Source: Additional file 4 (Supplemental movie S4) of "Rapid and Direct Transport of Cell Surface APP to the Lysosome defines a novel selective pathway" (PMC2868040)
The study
The authors express tagged APP together with fluorescent markers of intracellular compartments in cultured cells, and use confocal microscopy to ask where APP is found and where APP labelled at the cell surface goes. They also compare wild-type APP with disease mutants.

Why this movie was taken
It follows surface-labelled βAPP, a shortened wild-type APP starting 12 amino acids before the β-cleavage site, with an HA tag outside the membrane and CFP at its C-terminus. A live Cos7 cell expresses βAPP-CFP (not shown) and LAMP1-mRFP (red, lysosome marker). AlexaFluor 647-labelled anti-HA antibody was added to the medium; green is presumably this antibody, though the caption does not name the colour. Single view, laser-scanning confocal, 37°C. The caption says about 2 frames/min; the printed clock runs from 0 to 42 min 12 s over 50 frames, or about 52 s per frame. Scale bar 5 µm.

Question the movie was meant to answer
Does the antibody signal change in position over time, and does it coincide with the LAMP1 signal at any point; if so, when and where?

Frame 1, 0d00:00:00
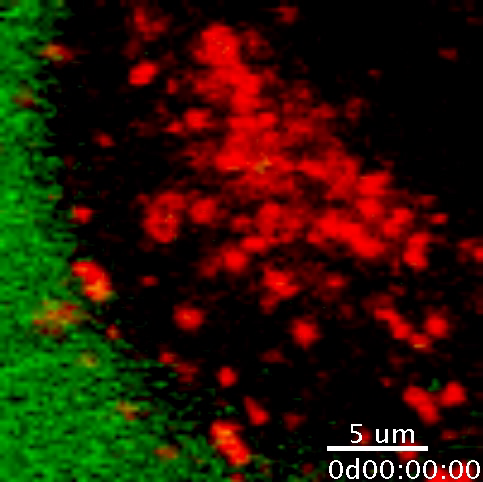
This Cos7 cell is at the start of an uptake assay, with the antibody still almost entirely outside it. APP normally travels through the secretory pathway to the plasma membrane, and much of it is then re-internalized through a tyrosine-based (YENPTY) signal in its cytoplasmic tail. In other work, this surface APP enters endosomes, which can recycle it, return it to the Golgi or pass it to lysosomes; in SN56 neuronal cells, some βAPP instead goes straight to lysosomes in macropinosomes larger than 0.5 µm, and antibody binding promotes this (PMC4501290). Here the anti-HA antibody cannot cross membranes, so it should enter mainly by riding on βAPP that was exposed at the surface, plus some by fluid uptake.

The antibody fills the medium beside the cell as an even haze and stops at the cell margin, showing that the membrane is intact. LAMP1-mRFP marks late endosomes and lysosomes, packed into a central cluster, probably gathered by dynein around the microtubule-organizing centre, with separate organelles reaching the periphery. The dark area beside the cluster may be the nucleus.

Inside, antibody is limited to a few faint puncta, some next to peripheral lysosomes, and small flecks on LAMP1 organelles. These may be early uptake or noise. Overlap at the thin margin is weak evidence for delivery, because medium above or below the cell can contribute. The test is whether antibody builds up inside LAMP1 compartments.

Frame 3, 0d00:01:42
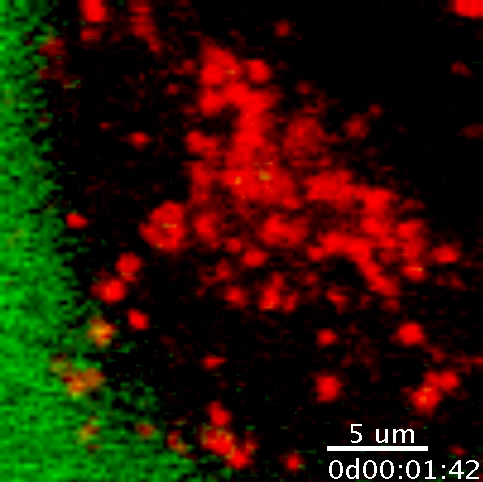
The cell is rearranging its lysosomes faster than it is visibly loading them with antibody. Over 102 s the central LAMP1 cluster keeps its place beside the dark, probably nuclear, region, while peripheral lysosomes regroup so much that most cannot be matched from one time point to the next. This fits the stop-and-go transport by kinesin and dynein known for lysosomes, though movement in and out of the focal plane would add to it.

One antibody fleck in the middle of the cluster persists throughout, so I would no longer call that one noise. Because it was there at time zero, it could be antibody taken up before recording or lysosomal autofluorescence. Other internal flecks come and go. Near the cell margin, an antibody spot touching a LAMP1 organelle at 51 s is followed by clear overlap nearby at 1:42, possibly early delivery, but their identity is uncertain and antibody in the adjacent medium could contribute. Sustained accumulation inside lysosomes is not yet evident.

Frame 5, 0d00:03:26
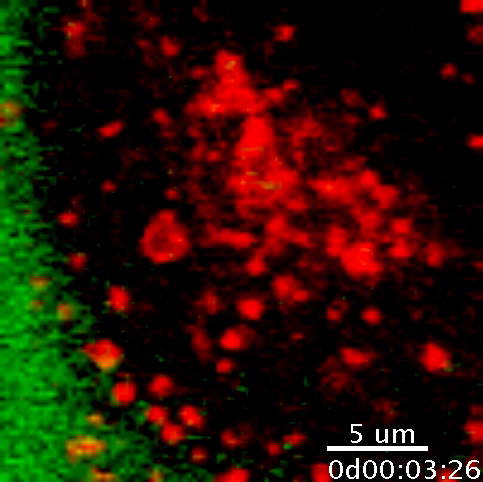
The cell is probably pushing its edge outward. The antibody-filled medium has withdrawn by roughly 1 µm along much of the margin, while the central LAMP1 cluster has hardly moved sideways. Lamellipodial spreading would do this, although a focus shift across a sloping edge could look similar. More separate lysosomes now occupy the cytoplasm between the cluster and the lower margin, consistent with outward transport, but individual routes cannot be followed.

One LAMP1 organelle about 2 µm across now shows a bright rim and dimmer interior, as expected for LAMP1 in the limiting membrane of a swollen late endosome or lysosome. Antibody flecks within it at 1:42 and 2:34 are reduced to tiny specks by 3:26, so it shows no progressive loading.

The mid-cluster antibody spot persists, and another recurs at the cluster's tip. Overlap near the margin also recurs on what is probably one LAMP1 organelle, now strongest on its side facing the medium. That makes noise less likely, but does not prove antibody is inside.

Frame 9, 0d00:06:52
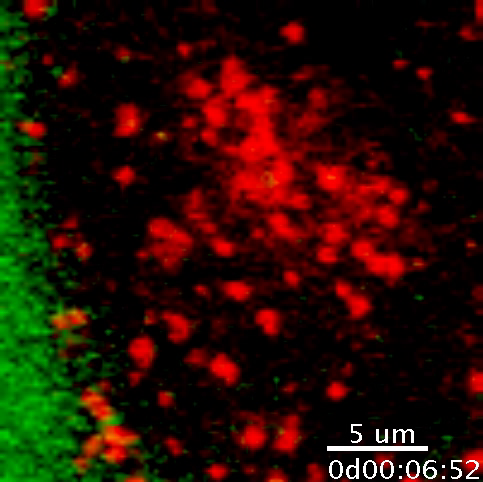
The cell is probably beginning to concentrate antibody at its lower margin, where surface βAPP would be internalized first. Antibody spots brighter than the thin haze around them sit against LAMP1 organelles there at 4:17, 6:01 and 6:52. Medium alone should not make such spots, so they may be endocytic carriers docking on lysosomes, or antibody clustered on the plasma membrane above or below them.

Overlap still fades away from the edge. A large LAMP1 organelle just inside the margin carries antibody at 5:09 and less at 6:01; its likely counterpart, deeper at 6:52, shows almost none, though its identity is uncertain. Delivery is therefore unproven. Inland, the mid-cluster spot persists and a small double-positive punctum appears between cluster and margin, but most lysosomes remain antibody-free.

The swollen LAMP1 organelle loses its clear rim and becomes dimmer and irregular, perhaps through fission or contact with neighbours, or because the focal plane now cuts its cap.

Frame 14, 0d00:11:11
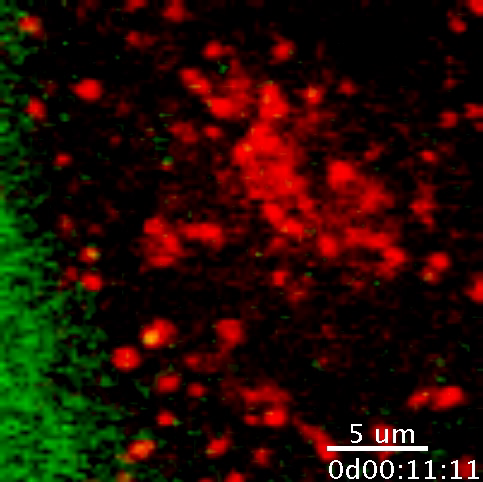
The cell now gives its best evidence so far that surface-derived antibody reaches LAMP1 compartments, first in those near the lower margin. A bright antibody punctum coincides with a LAMP1 organelle at 8:36, antibody sits against LAMP1 organelles at 9:27 and 10:19, and by 11:11 a compact spot lies on one side of a LAMP1 organelle, about 2.5 µm inside the edge of the medium haze. Medium alone is unlikely to explain that. An endosome docked on or fusing with a lysosome would look like this, but so could two carriers overlapping within the resolution limit. Because the organelles regroup between time points, I cannot show that one lysosome was loaded and moved inward.

Most inland lysosomes remain antibody-free, and the mid-cluster spot, still present at 10:19, is no longer distinct at 11:11.

The swollen LAMP1 organelle is round again from 7:44, with a dimmer interior at 10:19, so its earlier irregularity was probably not permanent fission. Along the lower margin the medium stays within about 0.4 µm of where it was, while beside the upper part of the cell it withdraws by up to another 0.5 µm, so outward spreading has paused below but probably continues above.

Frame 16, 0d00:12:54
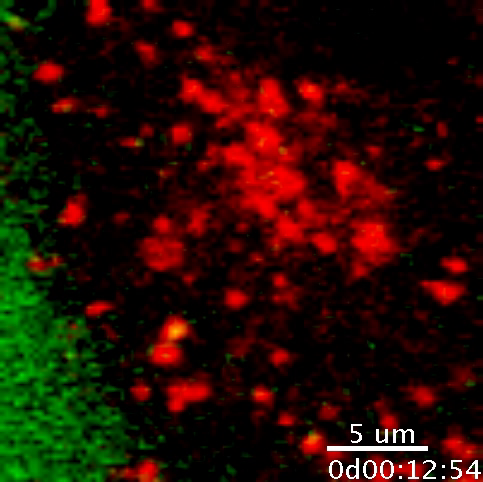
The cell is probably carrying antibody in a LAMP1 compartment, rather than just having an endosome pass by one. The double-positive organelle near the lower margin most likely persists for 103 s. Its antibody spot sits to one side at 11:11, lies within a broader LAMP1 body at 12:02, and largely coincides with a compact LAMP1 organelle by 12:54, about 1 µm from its starting position and farther from the medium. Two carriers overlapping by chance would be less likely to stay together, so docking, fusion or shared cargo becomes more plausible, though resolution still cannot place antibody in the lumen.

The broad body at 12:02 is followed by two touching organelles, the second nearly antibody-free. They may have made brief contact without much content exchange, or simply moved past each other.

Another LAMP1 organelle, well inside the lower part of the cell, carries antibody at one edge at 12:54, and weak flecks reappear in the central cluster. Most lysosomes, including the swollen one, still show little or none, so loading is selective so far.

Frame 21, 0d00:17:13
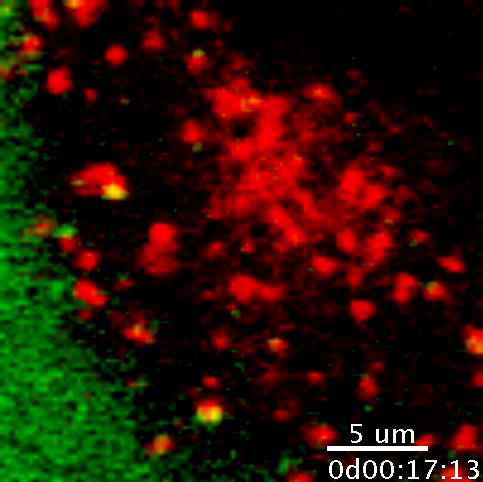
The cell is now delivering antibody to more LAMP1 organelles, and some are well inland, where overlap with the medium at the margin cannot explain it. Near the left margin, an antibody punctum lies between LAMP1 organelles at 15:29, touches one at 16:21 and overlaps its edge brightly at 17:13. This is the sequence expected if an endosome carrying βAPP docks on a lysosome and then fuses with it or exchanges content, although the off-centre spot also fits docking alone.

In the lower cytoplasm, a LAMP1 group with little antibody at 12:54 gains some by 13:46. Antibody is then found on a LAMP1 organelle there at every time point, ending as a bright patch on one side. That persistence favours real association over chance crossing, even if it is not always the same organelle.

The cell probably draws its lower edge back at the same time: the medium advances 1 to 2 µm there since 12:54 while the central cluster stays put, reversing the earlier spreading, although a focus change could contribute. The double-positive organelle from 12:54 shows only weak antibody at 13:46 and cannot be followed further, so its retention remains unproven. The swollen organelle still has almost none, so loading remains uneven.

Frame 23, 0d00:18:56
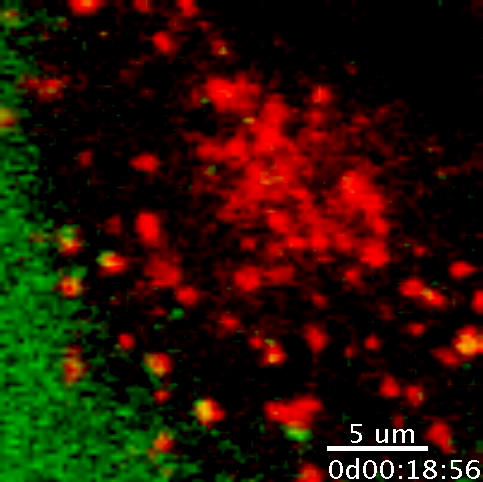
The cell is now holding antibody on at least one LAMP1 organelle, which favours stable association over a passing endosome. In the lower cytoplasm, a double-positive organelle stays almost in place for 103 s and keeps its antibody throughout, although the antibody moves from one side of the LAMP1 body to another. That fits a docked or fused endosome turning with the lysosome. Motion between channel scans, if they were sequential, could also shift the two signals.

The bright pair near the left margin probably moves about 3 µm between 17:13 and 18:04, with antibody still attached, though its identity is uncertain.

Supply from endosomes seems to continue: at 18:56 an antibody punctum newly abuts a lower LAMP1 group with little overlap, and another lies free of LAMP1, as expected of a carrier not yet docked. Toward the right edge, antibody covers much of a LAMP1 organelle by 18:56. The central cluster shows only flecks, and the swollen organelle remains essentially antibody-free.

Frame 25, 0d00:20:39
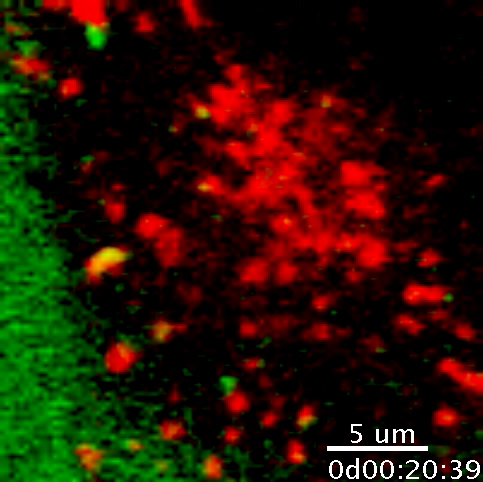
The cell is bringing antibody to LAMP1 organelles both near its margin and at the edge of the central cluster, but some contacts look reversible. Near the left margin, two neighbouring double-positive organelles at 19:47 are followed by one elongated body about 2 µm long, with antibody along much of its length. Fusion could produce this, as could two organelles lying side by side.

At the cluster's edge, two faint antibody puncta with little LAMP1 overlap at 18:56 probably become double-positive by 20:39. One already coincides with LAMP1 at 19:47, suggesting that delivery is reaching perinuclear lysosomes.

The lower double-positive organelle weakens my case for fusion: if it is the same pair, its antibody overlaps at 18:56, sits at the side at 19:47 and mainly abuts LAMP1 by 20:39. Docking or a brief contact fits better. The organelle at the right edge also loses its clear overlap. Antibody-rich puncta with little LAMP1 remain, including one abutting a large LAMP1 body at upper left, so incoming carriers probably continue to arrive.

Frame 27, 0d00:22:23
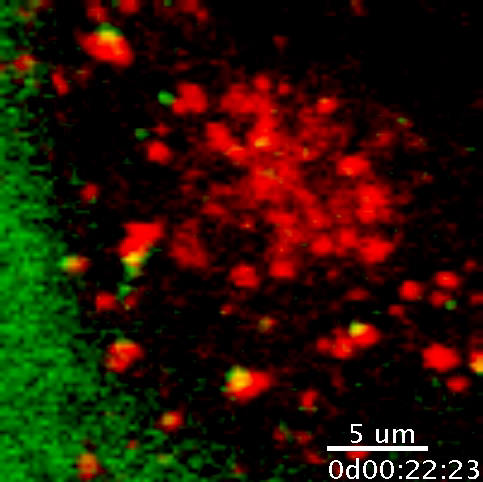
The cell now gives its clearest sequence of endosome-lysosome contact, twice, in the lower cytoplasm well away from the medium. An antibody punctum that abutted a LAMP1 organelle at 20:39 is followed by bright overlap by 21:31, which still covers one side of a larger LAMP1 body at 22:23, with an antibody-only rim. The antibody there more than doubles between 20:39 and 21:31, so either more cargo arrived, the punctum came into focus, or a different carrier moved in; I cannot be sure it is the same one. Farther right, another punctum beside an elongated LAMP1 body at 21:31 overlaps one by 22:23. Docking followed by kiss-and-run or full fusion would explain this, but the antibody remains off-centre, so complete content mixing is not shown.

Not every overlap holds. The upper-left LAMP1 body is largely double-positive at 21:31 but carries antibody only at one end by 22:23. The elongated body near the left margin is probably followed by a compact spot among LAMP1 organelles, then by antibody at one LAMP1 end trailing beyond it. Partial separation, rotation or a regrouping of neighbours could do this.

Beside the central cluster, antibody puncta with little LAMP1 are present, so delivery there remains unsettled.

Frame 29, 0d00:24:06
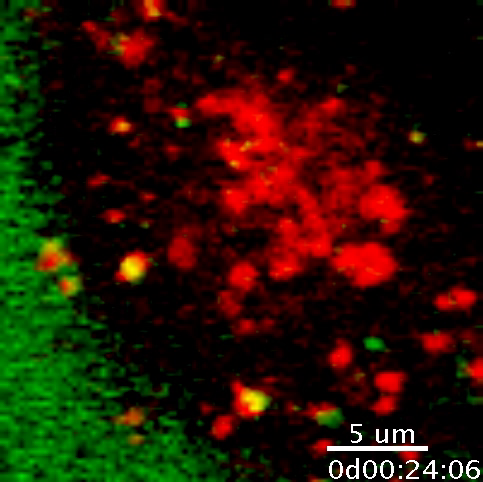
The cell is holding antibody in some LAMP1 organelles while other contacts come apart. The lower double-positive organelle is the stronger case for stable delivery. It remains bright for a third and fourth time point, with antibody covering most of a compact LAMP1 body at 23:14 and still overlapping broadly at 24:06, as fusion or tight docking would allow.

The contact farther right, which I counted as a second clear sequence, now looks transient: an antibody punctum merely abuts LAMP1 at 23:14, and one lies free by 24:06. If it is the same carrier, it undocked or just passed by.

Near the left margin, antibody trailing from one LAMP1 end is probably followed by a side-by-side pair, then a compact body with almost complete overlap, the order expected for content mixing.

Beside the central cluster, two antibody puncta with little LAMP1 coincide with small LAMP1 signals at 23:14. By 24:06 one remains overlapped while the other mostly abuts LAMP1. Small late endosomes may be fusing or maturing here, yet the large perinuclear lysosomes stay nearly antibody-free.

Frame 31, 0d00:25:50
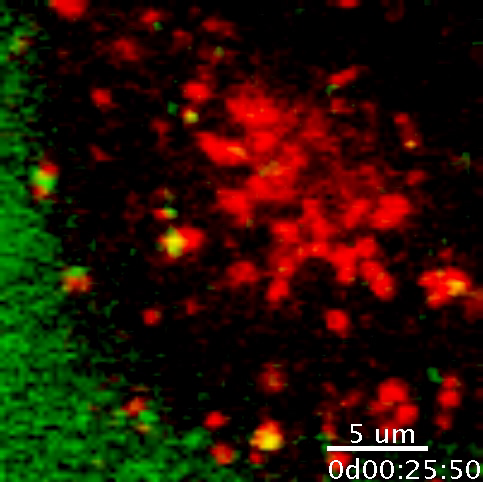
The cell keeps antibody with LAMP1 in one organelle while another pairing probably comes apart and re-forms on its way inland. The lower double-positive organelle is now bright for its fifth and sixth consecutive time points, almost completely overlapping at 24:58, then with antibody on one side of a LAMP1 body at 25:50. It drifts about 2 µm toward the lower edge, and this shared movement strengthens the case for fusion or tight docking.

For the pair that was near the left margin, my reading of content mixing now looks too strong. A bright antibody punctum mostly abuts LAMP1 at 24:58, and by 25:50 antibody overlaps one end of a larger LAMP1 body. If it is the same carrier, it has gone from about 3 to about 6 µm inside the edge in under two minutes, as inward transport would do, and reversible docking fits better than full fusion, though motion between channel scans could separate the signals. A new antibody-LAMP1 pair appears at the left margin by 25:50, so contacts still begin at the edge.

Farther right, an antibody punctum touches LAMP1 at 24:58, but one is mostly free again at 25:50. The large LAMP1 mass at the cluster's lower edge gives way to separate, elongated bodies with little antibody, perhaps through dispersal, fission or a focal shift.

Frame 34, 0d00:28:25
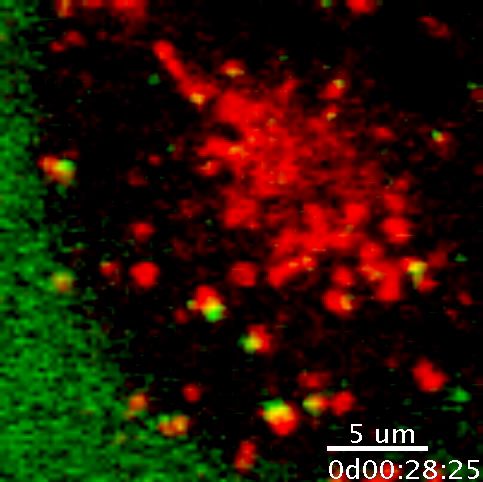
The cell now has more double-positive LAMP1 organelles inland, yet individual contacts still differ in stability. The lower double-positive organelle remains bright through 28:25, its ninth consecutive time point, although the antibody has shifted to one side. Nearly seven minutes of shared movement favours fusion or tight docking over chance crossing.

Elsewhere the contact looks looser. In the new pair near the left margin, antibody clearly separates from LAMP1 at 26:42, overlaps it almost fully at 27:33, then sits off-centre, as repeated docking would produce. Farther inland, probably in the pair that left the margin earlier, an antibody punctum overlaps a large LAMP1 body at 26:42, lies just off it at 27:33, and overlaps a LAMP1 body lower down at 28:25, possibly a different partner. Two other puncta in the lower cytoplasm go from abutting LAMP1 to partial overlap, suggesting continuing delivery.

LAMP1 organelles at the cluster's right side carry antibody at all four time points, so association is reaching the perinuclear pool, while most of the cluster shows only flecks.

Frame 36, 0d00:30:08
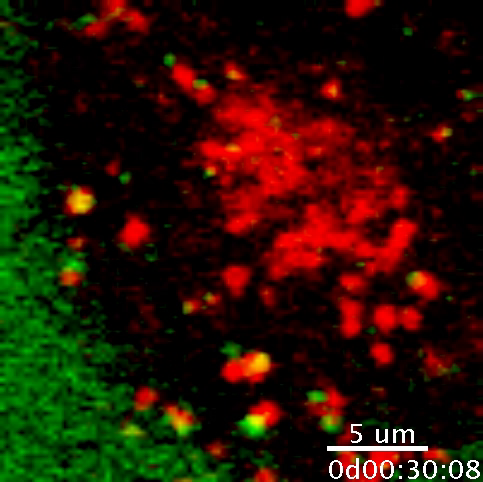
The cell is keeping antibody near LAMP1 organelles, but how closely the two signals join still changes within a minute. Near the left margin, an antibody punctum that overlapped LAMP1 at 28:25 lies about 1 µm off it at 29:17, then a compact body with almost complete overlap appears by 30:08. If these are the same partners, this is another cycle of contact and separation, so the full overlap need not mean permanent fusion.

The lower double-positive organelle reaches its eleventh consecutive time point, broadly overlapping at 29:17 but with antibody off to one side at 30:08. Persistent tethering now explains it at least as well as content mixing.

Farther inland, two antibody-LAMP1 pairs approach each other and are probably followed by touching LAMP1 bodies, one broadly double-positive, perhaps sharing cargo. Antibody stays with LAMP1 at the cluster's right side, while several antibody-free lysosomes separate below the cluster, so loading remains selective.

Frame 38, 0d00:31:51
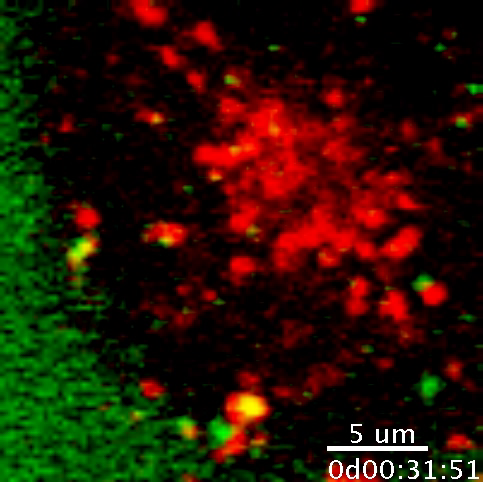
The cell now shows antibody more deeply embedded in a LAMP1 organelle while other contacts loosen, so docking and delivery have different outcomes. The lower double-positive organelle carried antibody off to one side at 30:08. Its likely successor holds antibody surrounded by LAMP1 signal at both 31:00 and 31:51, as expected if an endosome has fused with a lysosome and released its cargo inside. The nearby second pair could be mistaken for it at 31:51, and antibody lying above or below the organelle would look similar.

At the cluster's right side, antibody slides from overlapping LAMP1 to abutting it, which favours tethering over lasting fusion there. Near the left margin, the full overlap becomes off-centre by 31:00, supporting reversible contact; by 31:51 a mostly antibody-free LAMP1 body lies beside a double-positive one. Farther inland, a lysosome that was nearly antibody-free probably gains a patch. A bright antibody punctum without LAMP1 near the lower right suggests that undocked carriers remain.

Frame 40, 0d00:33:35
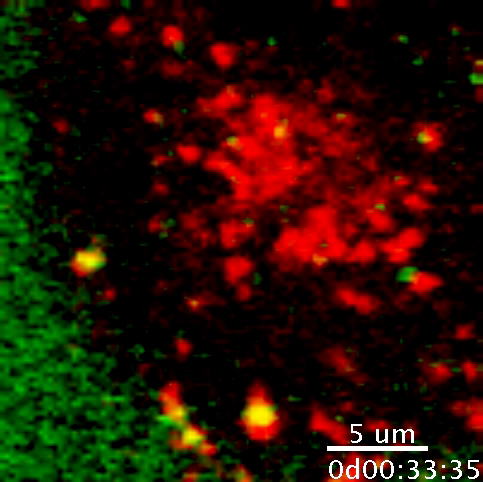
The cell keeps antibody with LAMP1 in its lower organelle, but its position there still varies. Antibody embedded in LAMP1 signal at 31:51 sits toward one side at 32:43, then is again flanked by LAMP1 on two sides by 33:35. Antibody confined to one part of a fused, rotating organelle could do this, as could an endosome tethered to its surface, so the embedded view alone does not prove delivery into the lumen.

Near the left margin, antibody on the medium-facing side of a compact LAMP1 body at 32:43 overlaps it broadly by 33:35, another swing toward overlap. Along the lower margin, double-positive organelles line up in a chain, perhaps including the former second pair. At the cluster's right side, antibody probably overlaps LAMP1 briefly, then abuts it again, as in reversible docking.

The inland patch I suggested was newly gained is not clearly retained, so it was probably a passing contact.

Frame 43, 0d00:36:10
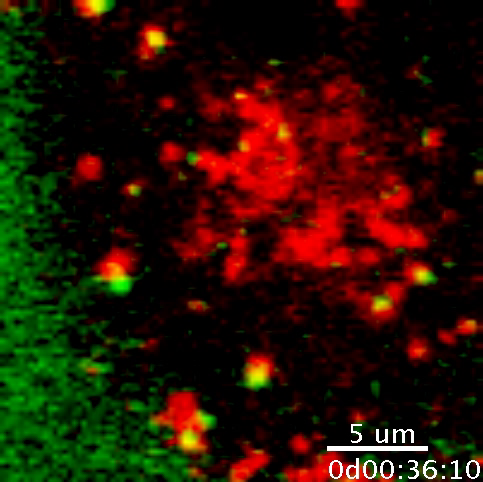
The cell shows that antibody looking embedded in a lysosome can still come away from it. In the lower organelle, antibody flanked by LAMP1 at 33:35 shifts to one side at 34:27, mainly abuts an elongated LAMP1 body at 35:18, then overlaps a compact one from the opposite side at 36:10, about 2 µm farther inland. If these are the same partners, a tethered endosome swinging around a lysosome fits better than complete mixing, so my fusion reading at 31:51 was too strong; motion between channel scans could exaggerate the separation.

Near the left margin, broad overlap also loosens stepwise until much of the antibody lies beyond LAMP1. At the cluster's right side the opposite happens: an abutting punctum overlaps LAMP1 by 34:27 and stays partly overlapped through 36:10, a longer hold than before.

New contacts keep forming: a LAMP1 body just below the cluster gains an antibody patch by 36:10, and antibody now overlaps LAMP1 organelles at upper left. Within the central cluster, two small antibody spots sit on or beside LAMP1 at every time point from 33:35, so some perinuclear organelles now keep antibody, although most still show only flecks.

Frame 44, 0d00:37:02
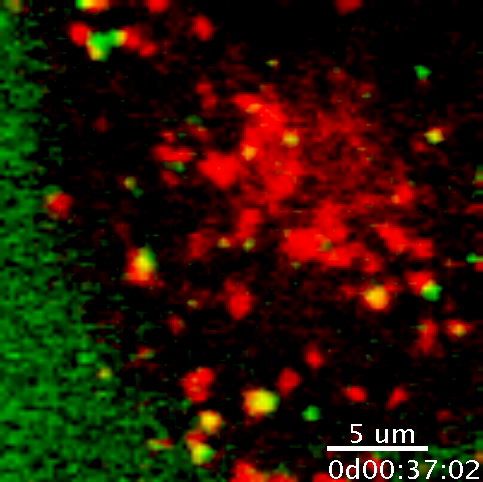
The cell keeps antibody with several LAMP1 organelles while individual contacts tighten or loosen in under a minute. In the lower organelle, antibody now overlaps LAMP1 broadly after a shift of about 1.5 µm toward the lower edge, so this association persists although its geometry keeps changing. In the left-margin pair, antibody that lay mostly beyond LAMP1 is probably back over it, now on the opposite side, which fits a tethered endosome swinging around its partner better than steady mixing. This pair also moves more than 1 µm and now lies about 4 µm inside the edge, so the contact is probably carried inland while it swings.

Just below the cluster, the new antibody patch persists and now coincides with most of a compact LAMP1 body, as fusion or tight docking would allow. At the cluster's right side, by contrast, the longer hold loosens and antibody mainly abuts LAMP1. At upper left, antibody lies largely between LAMP1 bodies, perhaps a carrier touching more than one lysosome.

The lower-margin LAMP1 group separates into a nearly antibody-free body and two double-positive ones, so neighbours can meet without sharing cargo evenly. Free antibody puncta suggest that undocked carriers remain.

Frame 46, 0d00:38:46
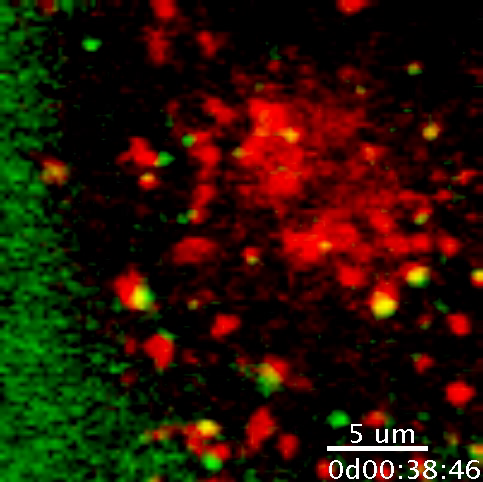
The cell is holding antibody on its most persistent LAMP1 partners while briefer contacts form and break within a minute, which fits tethering or kiss-and-run better than irreversible fusion for many pairs. The clearest brief contact is in the lower cytoplasm. An antibody punctum free of LAMP1 at 37:02 is probably the one partly overlapping a small LAMP1 body at 37:54, then free again at 38:46.

The lower organelle moves inland by about 1 µm. Its antibody is flanked by LAMP1 at 37:54, then sits dimmer on the opposite side, so looking embedded is again not lasting; a focus shift could explain the dimming. Near the left margin, antibody also swings around its LAMP1 partner as the pair moves together.

Just below the cluster, the patch persists and brightens but lies toward one side, so tight docking remains possible. At the cluster's right side, the loosened contact tightens into broad overlap at 37:54 and 38:46. Most central lysosomes still show only flecks.

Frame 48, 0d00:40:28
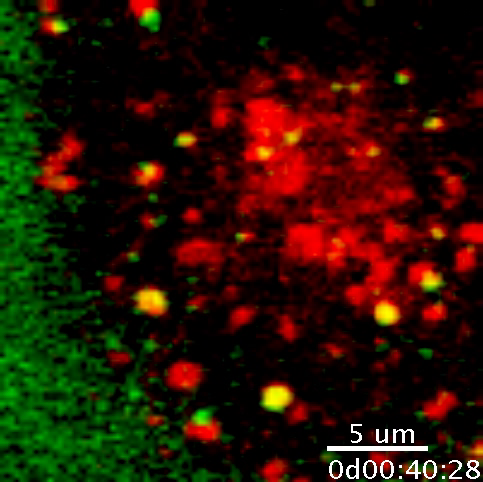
The cell now has three of its long-lived antibody-LAMP1 pairs converging on close overlap, which revives docking followed by content exchange as an explanation. The lower organelle's antibody sits brightly to one side at 39:37, then almost fills a compact LAMP1 body by 40:28, about 1 µm nearer the lower edge. The left-margin pair, now well inland, and the patch just below the cluster tighten over the same two steps. Other pairs are still offset, in different directions, so a common channel shift is unlikely to explain this. Since similar full overlaps have loosened before, fusion is still unproven.

At the cluster's right side, broad overlap becomes off-centre again, as with a tether. Left of the cluster, an abutting punctum overlaps a small LAMP1 body by 39:37 and more broadly by 40:28; another, mostly free at 39:37, is probably on LAMP1 by 40:28. Within the cluster, the two antibody spots hold through 40:28 and are at their brightest so far, as continuing delivery would produce, though most perinuclear lysosomes remain unloaded.

